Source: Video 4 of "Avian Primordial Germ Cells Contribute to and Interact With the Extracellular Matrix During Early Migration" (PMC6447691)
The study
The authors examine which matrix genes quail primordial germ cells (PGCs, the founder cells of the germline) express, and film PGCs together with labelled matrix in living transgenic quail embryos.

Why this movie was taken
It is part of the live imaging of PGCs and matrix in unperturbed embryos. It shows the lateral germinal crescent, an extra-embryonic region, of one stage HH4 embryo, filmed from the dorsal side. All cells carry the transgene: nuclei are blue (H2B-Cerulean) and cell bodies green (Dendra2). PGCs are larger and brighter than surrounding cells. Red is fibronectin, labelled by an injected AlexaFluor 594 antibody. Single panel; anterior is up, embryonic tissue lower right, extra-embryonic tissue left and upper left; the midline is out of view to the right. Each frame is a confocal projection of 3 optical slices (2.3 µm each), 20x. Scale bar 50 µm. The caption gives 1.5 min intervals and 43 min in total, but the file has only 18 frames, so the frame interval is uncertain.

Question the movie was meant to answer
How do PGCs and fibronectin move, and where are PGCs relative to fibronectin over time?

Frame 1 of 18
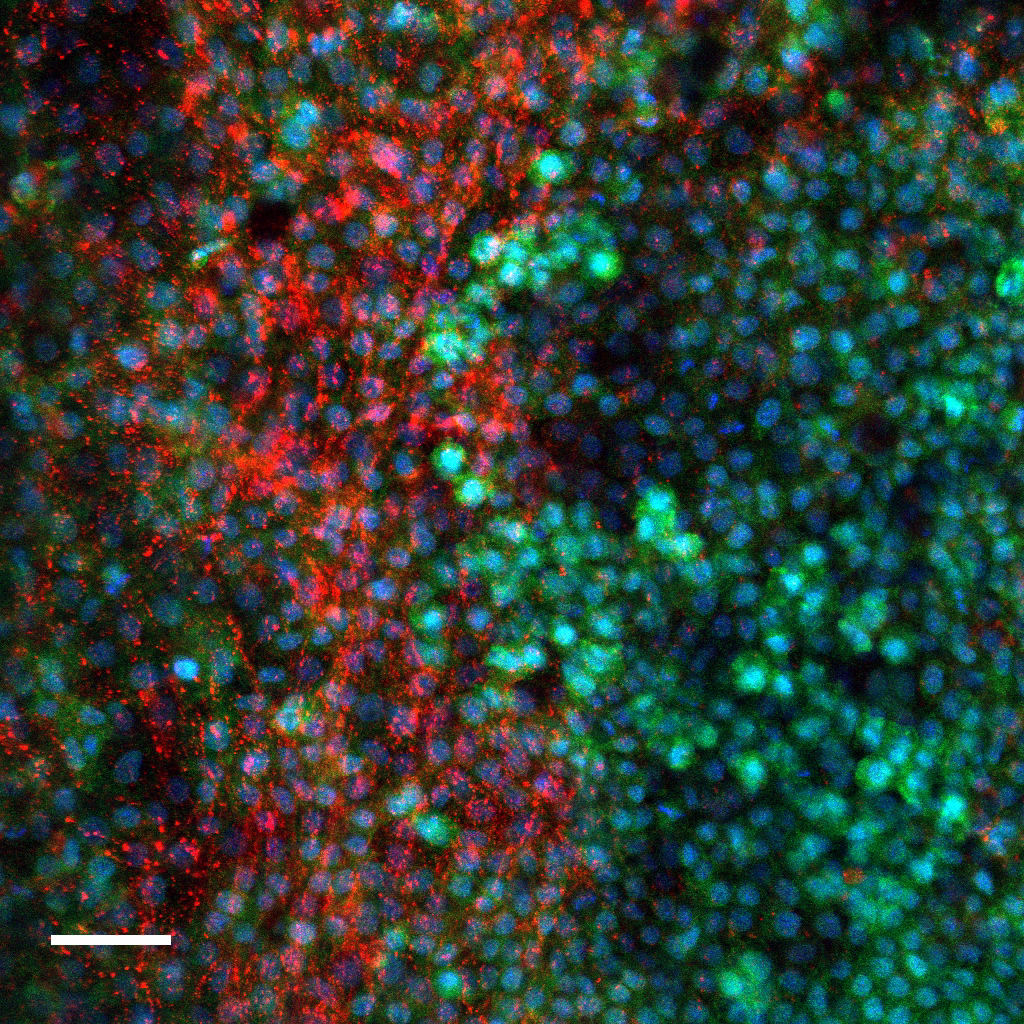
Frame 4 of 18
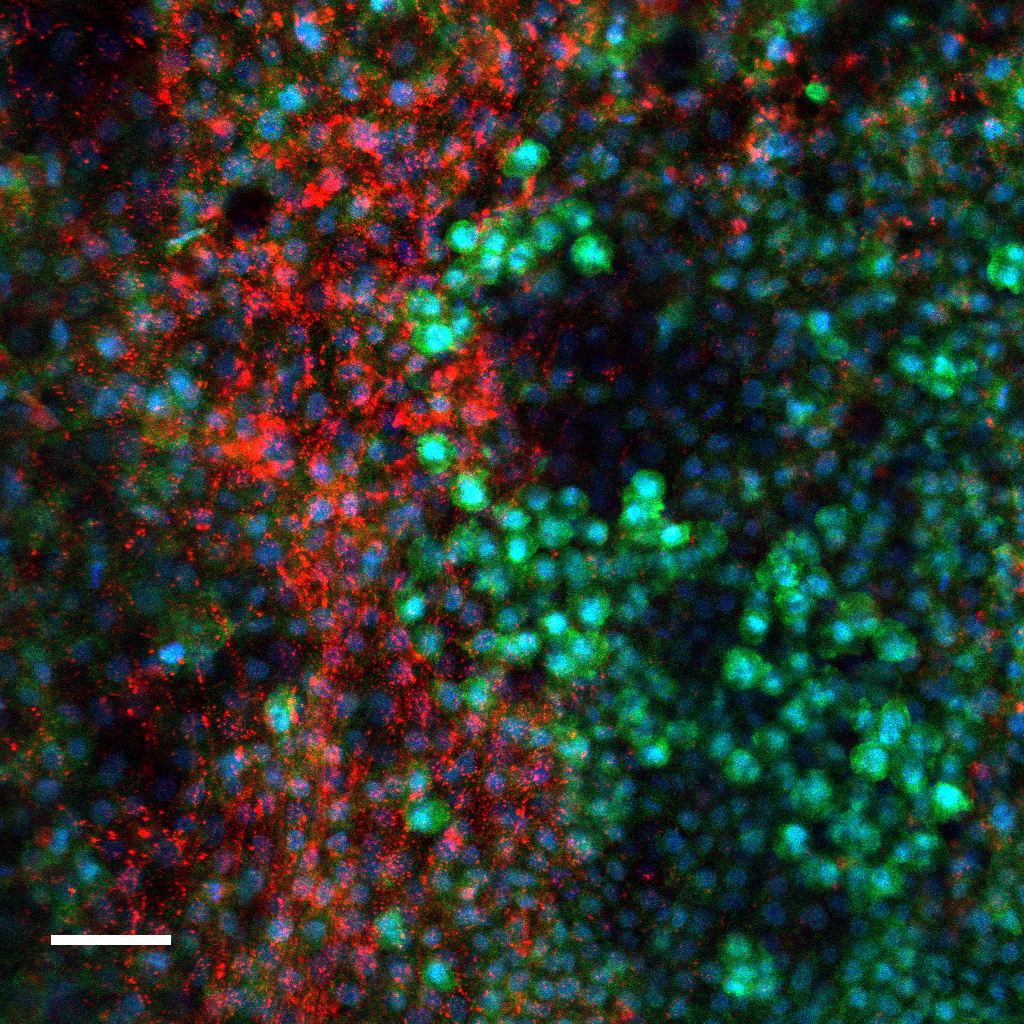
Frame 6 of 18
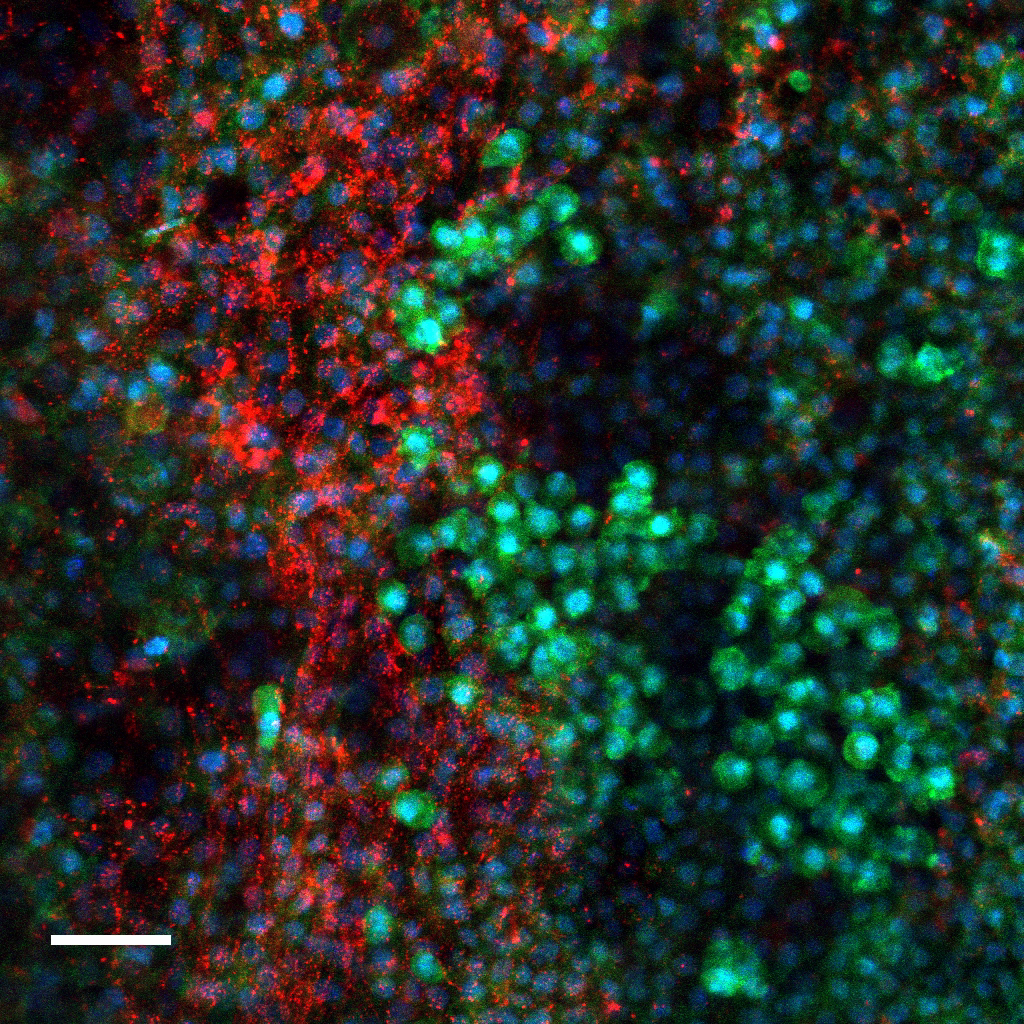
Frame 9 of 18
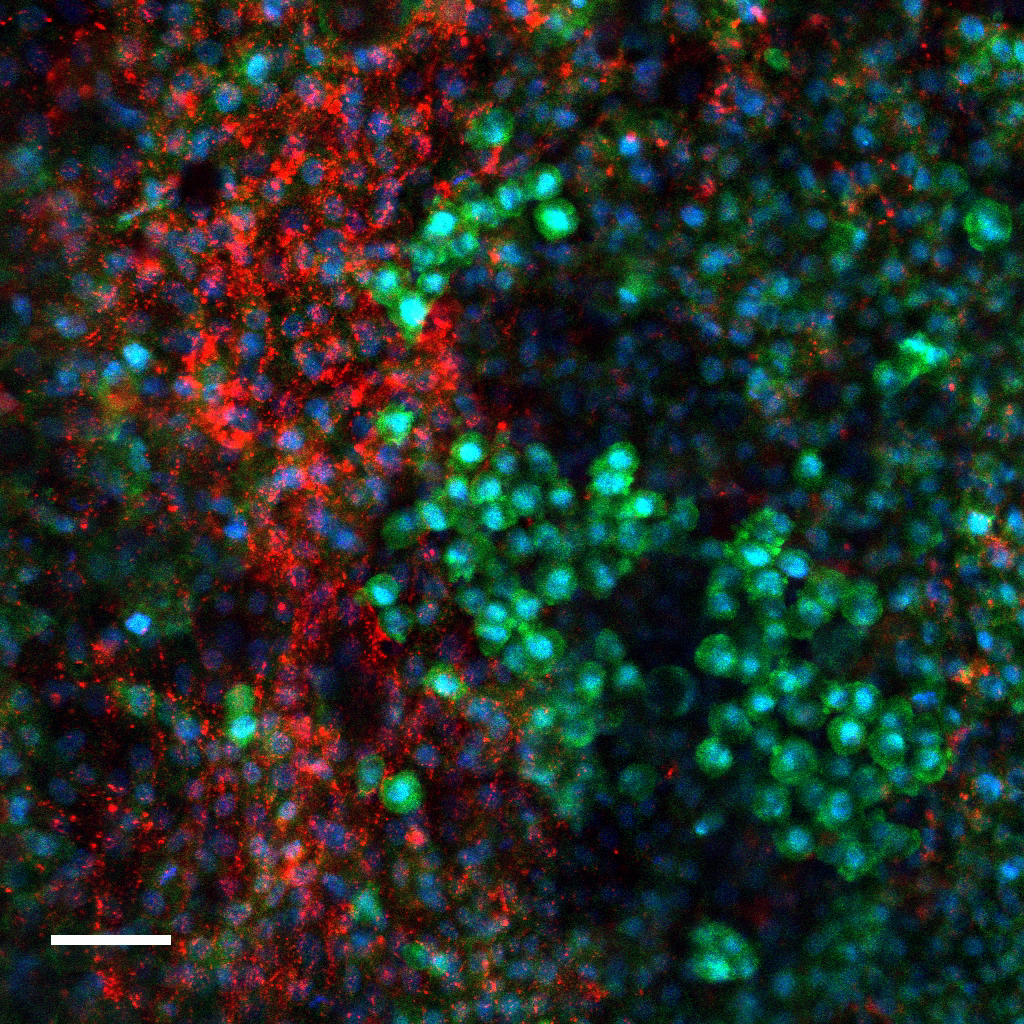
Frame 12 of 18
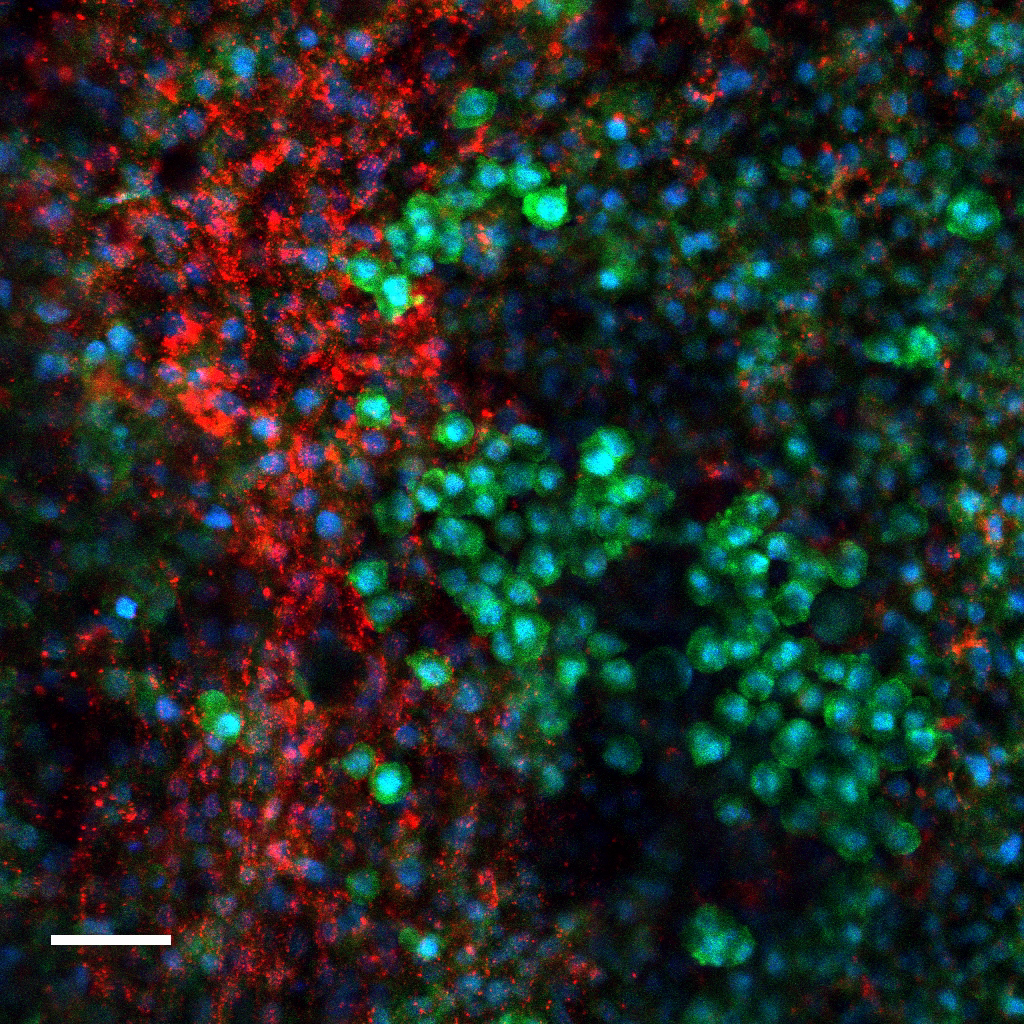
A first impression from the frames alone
One PGC makes a brief run from the fibronectin patch toward the bright-cell group, then stops beside it. Seen: the pair's gap roughly doubles, from about 16 to 33 µm, and the cell ends at the edge of the bright-cell group, after which it is carried with the tissue. The partner stays with the patch. Inference: a short run that ends on reaching other cells could reflect cell-cell attraction, a pause after contact, or a push from below. The stop at the group edge makes this more specific than random jostling.

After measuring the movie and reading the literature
A germ cell sprints, grazes a cluster, stops
In one living quail embryo, one early germ cell left its partner, moved about 20 µm against the flow of the surrounding tissue within a few minutes, skirted the edge of a cluster of bright cells (probably other germ cells) and then moved with the tissue; nothing measured in these movies shows that the cluster attracted or stopped it.

The test the finding needs most, many departures with free choice of direction, cannot be run on these movies, and the substitutes did not support it. What remains is one cell in one embryo.

Avian germ cells in the germinal crescent ride a moving sheet of tissue while crawling on their own. Here the crawling is plain. The gap between two bright border cells stays near 15 µm for three frames, rises to 33 µm by frame 6 and then stays at 32-39 µm. The lower cell can be followed without a break; its nucleus is stretched or lobed during the run and round afterwards. Somatic patches around it move up and left while it moves right. After subtracting that flow it travels 21.7 µm in three steps and nearly stops, while its partner moves less than 1 µm. It is the largest displacement of 113 bright tracks in the movie. The tracker reports a few equally large values among dim cells, not checked by eye. The run probably took about 7.5 min, inferred from dropped frames.

The first reading needs correcting. The cell left the margin of the fibronectin patch, with the same red signal around it before and after, and its net path missed the group's centre by 38°. It came within 14.6 µm of a bright neighbour at frame 5, then slid along the edge, ending 16.6 µm away. It did not halt on first touch.

Does the stopping place carry information? With five brightness cut-offs, 15-36% of random headings of equal length would have ended as close to a bright nucleus. In five movies, 88 large displacements ended near bright cells as often as rotated controls, 85% and 84%, a test with little power in dense tissue. There is no overall bias toward the nearest bright cell; two of 18 subset comparisons lean weakly toward the local bright cells, and this is not clear for the largest runs. No second departure ending at other germ cells was confirmed in 4 independent movies. In one of them, earlier in this embryo, the authors' arrowed cell makes a similar run away from a cluster.

The paper already describes erratic individual movements in the crop holding this pair, but does not measure this event; the five figures opened show no track. Start-and-stop migration is known in zebrafish, as are long contacts between germ cells there. The best account is an unusually long motile bout of one cell. A pause on contact remains possible; attraction is unsupported, carriage by the visible tissue is contradicted, and the cause of the start and stop is untested.

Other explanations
1. Stop or pause on contact (adhesion or jamming). For: the run ended one step after reaching 14.6 µm, and the cell then stayed about 16-23 µm from its bright neighbours through f15. Against: it slid about 9.5 µm further after first contact and the distance to that neighbour rose to 16.6 and 18.2 µm; no adhesion marker. About 0.25; not excluded.
2. Attraction to the group. For: the first two steps close the gap; in tracks with at most one contact neighbour the cosine to the local bright centroid was 0.14 ± 0.06 (>7 µm, n=141) and 0.21 ± 0.09 (>9 µm, n=72). Against: it is not clear at >11 µm (0.11 ± 0.13, n=31), these are 2 of 18 comparisons, nearest-cell cosines are about 0-0.1, and the net run missed the centroid bearing by 38°. About 0.07.
3. Push or carriage by tissue. Somatic patches around and between the cells moved the opposite way. A push by an unseen cell outside the thin optical stack is not tested. About 0.03.
4. Identity swap, drift, splice or focus. The track is continuous, drift is shared with the partner, and Video 5 shows the same event. Dropped frames lengthen steps but cannot send one cell against its neighbours. The group becomes crisper over the first frames, so movement in depth is unmeasured. Under 0.03.

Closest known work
Nearest: PMC6447691 (source, passages and five figures opened). Same embryo; already reports fast PGC movement that starts and stops (at fibronectin) and erratic individual motion. Left as new: one measured, flow-subtracted run that ends beside bright cells, and a null result for direction and end point.
PMC4837475 (passages opened): zebrafish PGCs at the gonad keep PGC-PGC contacts longer (109 min vs 34 min with gut), and also move away from each other after contact. Nearest precedent for a stop beside germ cells; later stage, other animal.
PMC5010735 (passages opened): zebrafish mesendoderm runs and tumbles; cites run-and-tumble in zebrafish PGCs (Reichman-Fried 2004, not opened).
PMC8260996 (passages opened): review of bleb-driven zebrafish PGC migration and repolarisation after tumbling.
PMC7479147 (search abstract only): Drosophila PGCs dispersing from clusters.

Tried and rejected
- Drift, identity swap and carriage by tissue: tested, rejected.
- Contact as the cause of the stop: random-heading control at the site. My first run (43%) counted dim nuclei as bright, so it was repeated at five cut-offs: 18-42%, no cut-off making the real end point unusual (15-36% as close). Leaving out headings toward the partner raises this to 23-57%. Pooled control in five movies: no excess, but near ceiling.
- Pooled end distances to bright cells were, if anything, longer than in controls in all five movies (e.g. 13.3 vs 11.8 µm in the main movie). This goes against capture, though hard-core spacing of cells would also produce it.
- Directional bias: null overall; weak lean in two subsets of 18 comparisons.
- Second-largest run in the main movie (f5-f9, up to 17.7 µm): a cell swinging round a clump it already touched, not a departure.
- Large tracker displacements in Videos 2, 6, 7 may be mislinks and are not counted as repeats.
Not possible here: adhesion or actin markers, full-depth tracking, long movies with many isolated departures.

